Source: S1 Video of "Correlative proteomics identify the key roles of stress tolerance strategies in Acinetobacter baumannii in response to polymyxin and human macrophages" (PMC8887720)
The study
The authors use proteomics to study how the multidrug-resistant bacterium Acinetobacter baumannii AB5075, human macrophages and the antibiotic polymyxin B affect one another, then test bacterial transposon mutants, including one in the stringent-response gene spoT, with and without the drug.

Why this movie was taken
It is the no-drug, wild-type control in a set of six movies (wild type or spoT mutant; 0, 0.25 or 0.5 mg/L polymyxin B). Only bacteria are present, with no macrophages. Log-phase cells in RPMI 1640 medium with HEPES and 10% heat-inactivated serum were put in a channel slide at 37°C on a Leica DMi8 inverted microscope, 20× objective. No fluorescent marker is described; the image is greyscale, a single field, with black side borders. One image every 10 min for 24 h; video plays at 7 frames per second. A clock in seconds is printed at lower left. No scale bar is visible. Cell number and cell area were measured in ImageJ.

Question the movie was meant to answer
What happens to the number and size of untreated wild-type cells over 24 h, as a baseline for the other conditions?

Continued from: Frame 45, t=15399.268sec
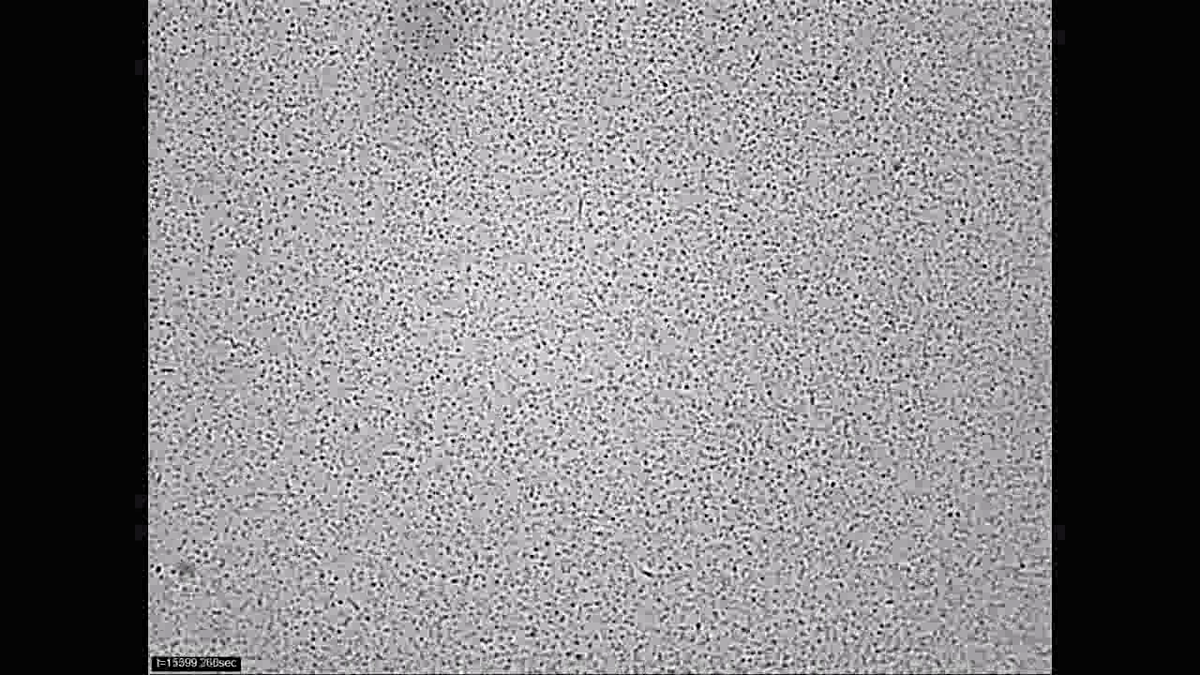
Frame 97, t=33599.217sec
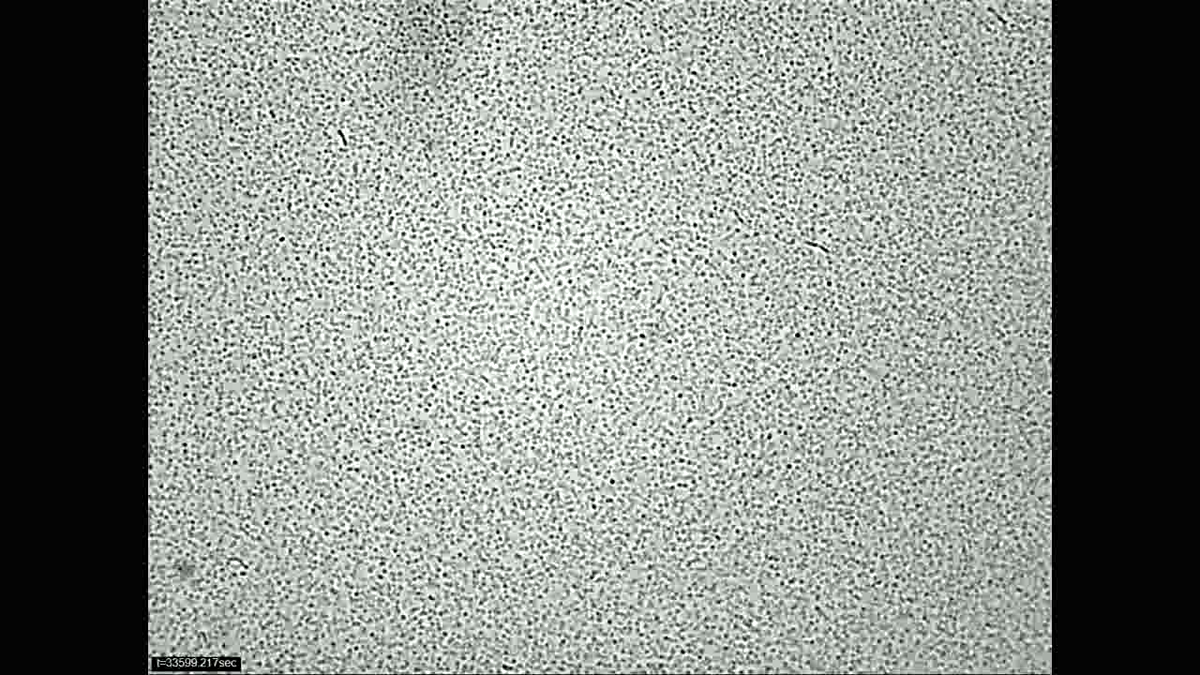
The population has probably entered stationary phase, at least in the visible layer. Five hours at a 33-minute doubling would mean a several-hundredfold increase, yet the layer gains only about a fifth, spread over hours, and changes little over the last 70 minutes or so. Oxygen or amino-acid shortage remains the likely brake. Cells suspended above could mask some growth, and slow division balanced by loss would look the same.

Most cells are still dots or short rods now that the image is clear, but real shrinkage is not supported: measured against their own darkness they are no smaller than in the first hour, and elongated profiles are no rarer. Reductive division, in which septation continues after mass growth slows, is therefore not shown, although crowding could hide a small decrease.

A few distinctly long, sometimes curved cells persist. One near the channel's imaged edge turns and drifts through eight consecutive images, and another bends as it moves for more than an hour, each keeping its length without visible division. They are real filaments or tightly joined chains, not chance alignments. They are too few to mark a population-wide septation defect; in other work, AB5075 cells that lack (p)ppGpp filament much more often in stationary phase (PMC12742793). No widespread lysis is evident, though intact outlines do not prove viability.

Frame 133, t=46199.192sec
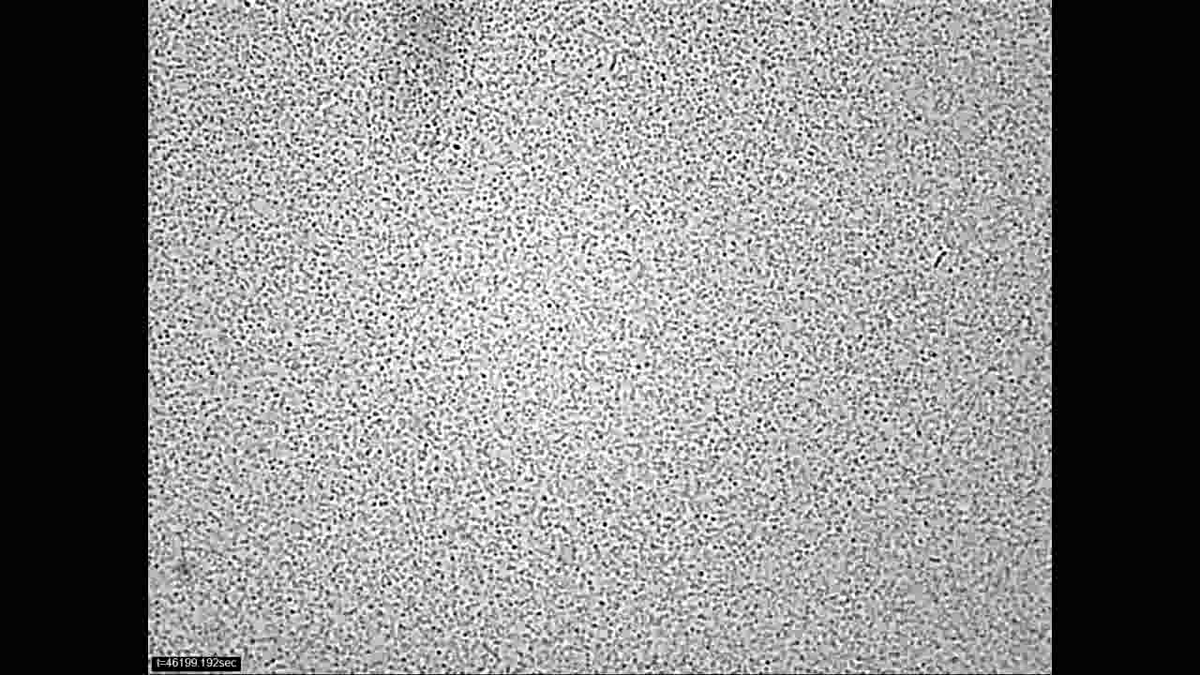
The visible population stays in stationary phase: over 3.5 hours the layer's density does not rise, whereas the early 33-minute doubling would have given a rise of about eightyfold. Cells suspended above the layer could still mask slow growth or turnover. Gaps have not opened and ghosts have not accumulated, so there is no sign of mass lysis, although viability remains unknown. Most cells are still dots or short rods, with no measurable change in size beyond what crowding and image detail produce. *A. baumannii* does not appear to encode RpoS, the sigma factor that drives stationary phase in *E. coli*, and the BfmRS two-component system takes part in its general stress responses (PMC6181384); (p)ppGpp may share that role here, but this is inference.

A long cell toward one side can be followed for the last two hours. It turns and bends between images while travelling steadily across nearly a third of the field, keeping its length and not dividing. It is a filament or tightly joined chain. Its steady course suggests slow fluid drift more than random motion, and shows that the layer remains loose.

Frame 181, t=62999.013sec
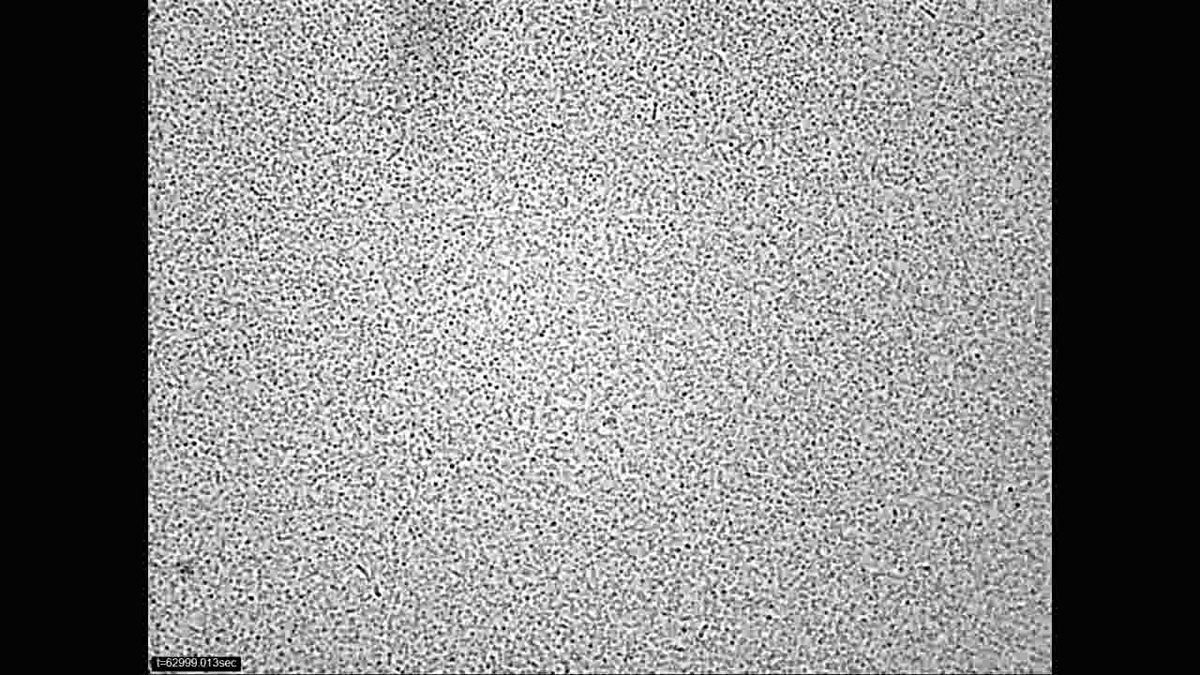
The wild-type population remains in apparent stationary phase for another 4 hours 40 minutes. The early 33-minute doubling would have multiplied it several-hundredfold, yet the layer's density rises by no more than a few percent. The plateau is not just a counting limit, since this layer could become visibly fuller; cells stacked out of focus could still be missed. Most cells are still dots or short rods, with no shrinkage that can be claimed.

Gaps have not opened and ghosts have not accumulated, arguing against mass autolysis. Starved cells are probably spending little beyond maintenance, but slow division balanced by loss remains possible. The cells still rearrange, which shows looseness, not viability, since dead cells also undergo Brownian motion.

Several long cells remain, including a close pair low in the field. The one already drifting along one side stays whole for at least 80 more minutes, making well over three hours without division. Another, on the upper side, behaves differently: for the last hour and a half it turns about a nearly fixed point, facing a new way in each image. It is probably held to the floor at one spot and swung by Brownian motion, a rare attached cell in a loose layer. Such cells remain too rare to suggest widespread septation failure.

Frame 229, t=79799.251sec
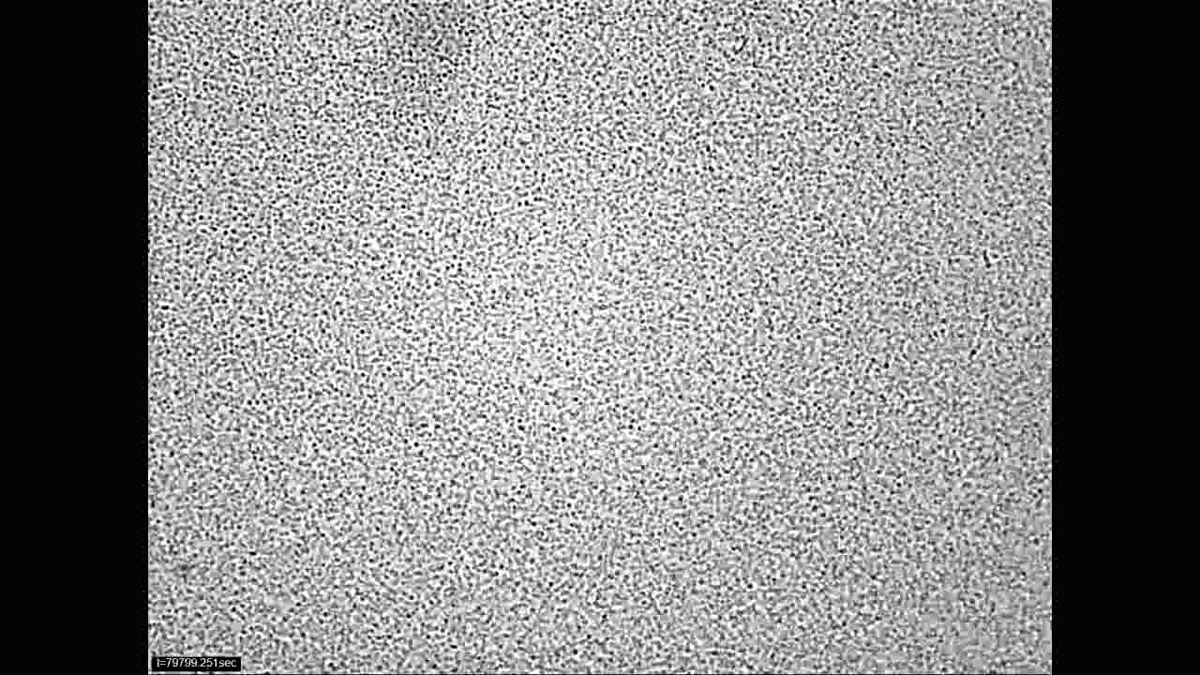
The wild-type population stays in apparent stationary phase to about 22 hours, with no sustained change in density over another 4 hours 40 minutes. Starved cells are probably living on maintenance metabolism, perhaps with some recycling of nutrients from the few that die, but slow turnover would be invisible here. The layer has neither thinned nor filled with ghosts, so mass lysis remains unlikely. The slightly finer grain is no larger than ordinary variation in image detail, so shrinkage cannot be claimed; most cells are still dots or short rods.

The long cell on the upper side keeps turning about the same point for about three more hours, nearly five in all, without moving off or visibly dividing. It is then gone within one or two images, so it probably came loose; lysis or a move out of focus would look the same. The long pair low in the field is also gone, by drift, division or tilting. Later, a long profile near one side turns and shifts, probably as one cell, and ends up looking shorter. That could be tilt or separation of daughters, so division cannot be claimed.

As a baseline, this control gives its most informative counts in the first hour and a half, before growth in the layer slows; later counts mostly reflect the plateau.

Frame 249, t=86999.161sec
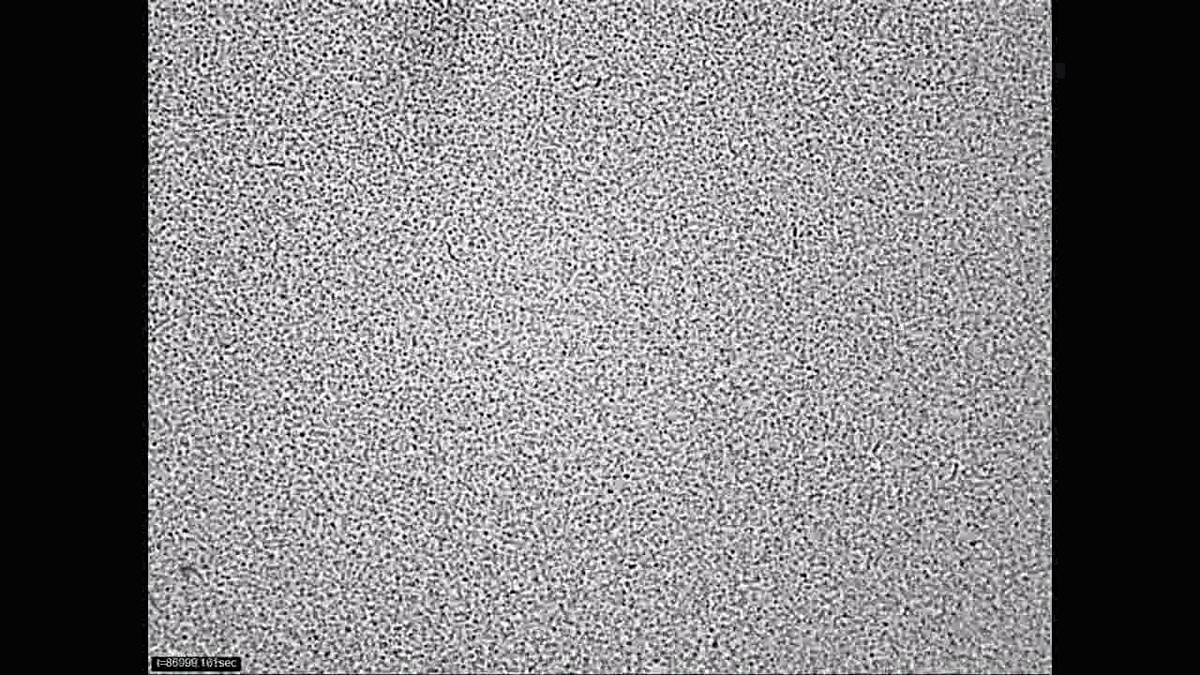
The wild-type population ends its 24 hours still in apparent stationary phase. In these last two hours, the early 33-minute doubling would have given about a twelvefold rise, yet the layer neither fills nor thins beyond the variation in image detail. Most cells remain dots or short rods, and no ghosts or gaps accumulate, so starved cells are probably keeping their envelopes intact on maintenance metabolism. Slow turnover and loss of viability would both be invisible.

Several long, thin cells stand out. One can be followed for most of these two hours as it drifts down from the upper side, bending into shallow S and C shapes without visible division. Another, left of centre, probably the same cell, goes from nearly straight to curved over the last 10 minutes. Both fit a flexible filament or unseparated chain. They are still too rare to suggest general septation failure.

The baseline is therefore about an hour and a half of rapid division, then slowing, then a lasting plateau of mostly short cells, with no demonstrated loss of size.

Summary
Wild-type *A. baumannii* balances wall elongation against septation; when fuel or oxygen runs short, growth slows and cells often become smaller. About 800 scattered log-phase cells, a third of them elongated, pinched or paired, began increasing without visible lag. By 70 minutes they had risen between four- and fivefold, an apparent doubling time near 32 minutes. Settling adds little, since the floor count stays almost flat over the same period in the two wild-type movies with polymyxin B. From about 90 minutes the gain per image fell step by step, and by about 2.2 hours the count in the layer had roughly doubled once more and almost stopped rising. It stayed flat to about 4.3 hours, crept up by about a fifth by 9 hours, then changed little to 24 hours. Oxygen or amino-acid limitation, with RelA-made (p)ppGpp slowing ribosome production, is the likely cause, but none was measured. Nearly all cells kept changing places, built no compact microcolonies and showed no widespread lysis. A few long cells drifted, bent and stayed undivided for hours.

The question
The movie answers partly. Number is clear early: untreated cells increase steadily from t=0 through about 5400 s, mainly by division. After that the gain slows. Overlap hides some cells, but the layer could have become visibly fuller, so the plateau at 13199, 46199 and 86999 s is not only a counting limit; growth among suspended cells could still be missed. Size shows no clear fall. Dots and short rods were already the majority at t=0, and the proportion of longer cells does not drop. Cells look smaller after 7200 s because their contrast falls by nearly half; a fixed brightness cutoff would therefore report a false decrease in area. Crowding could hide a small real change. Viability is not shown. The first hour and a half is therefore the safest baseline for the other conditions.

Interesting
1. *Rare long cells that stay undivided.* Thin, flexible cells, several times the usual length, persist through the plateau; one was followed for more than three hours (39000 to 51000 s) without dividing. They may be filaments or unseparated chains. Confidence that they exist is high, in which they are low. In other work, AB5075 cells lacking (p)ppGpp filament more in stationary phase (PMC12742793), so rare cells with little alarmone are one guess. Membrane and DNA dyes, labelled FtsZ and a (p)ppGpp reporter would test this.

2. *An early brake.* Accumulation slows from about 90 minutes, while cells cover only about a sixth of the floor, so lack of ground is unlikely to be the cause. Oxygen, amino acids or daughters staying suspended could explain it. Confidence in the slowing is high, in cause low. An oxygen sensor, Z-stacks and plate counts of the whole channel would separate these.

3. *A loose crowd with one tethered cell.* Cell positions were scrambled in every 10-minute step for 24 hours, so stable attachment was rare. One long cell was the exception, turning about a fixed point from about 16 to 20.7 hours before it disappeared. Serum proteins or capsule may block adhesion; AB5075 also switches between opaque and translucent forms that differ in biofilm formation (PMC10845969). Confidence in looseness is high, in cause low. Faster imaging, serum-free medium, capsule mutants and sorted variants would test this.

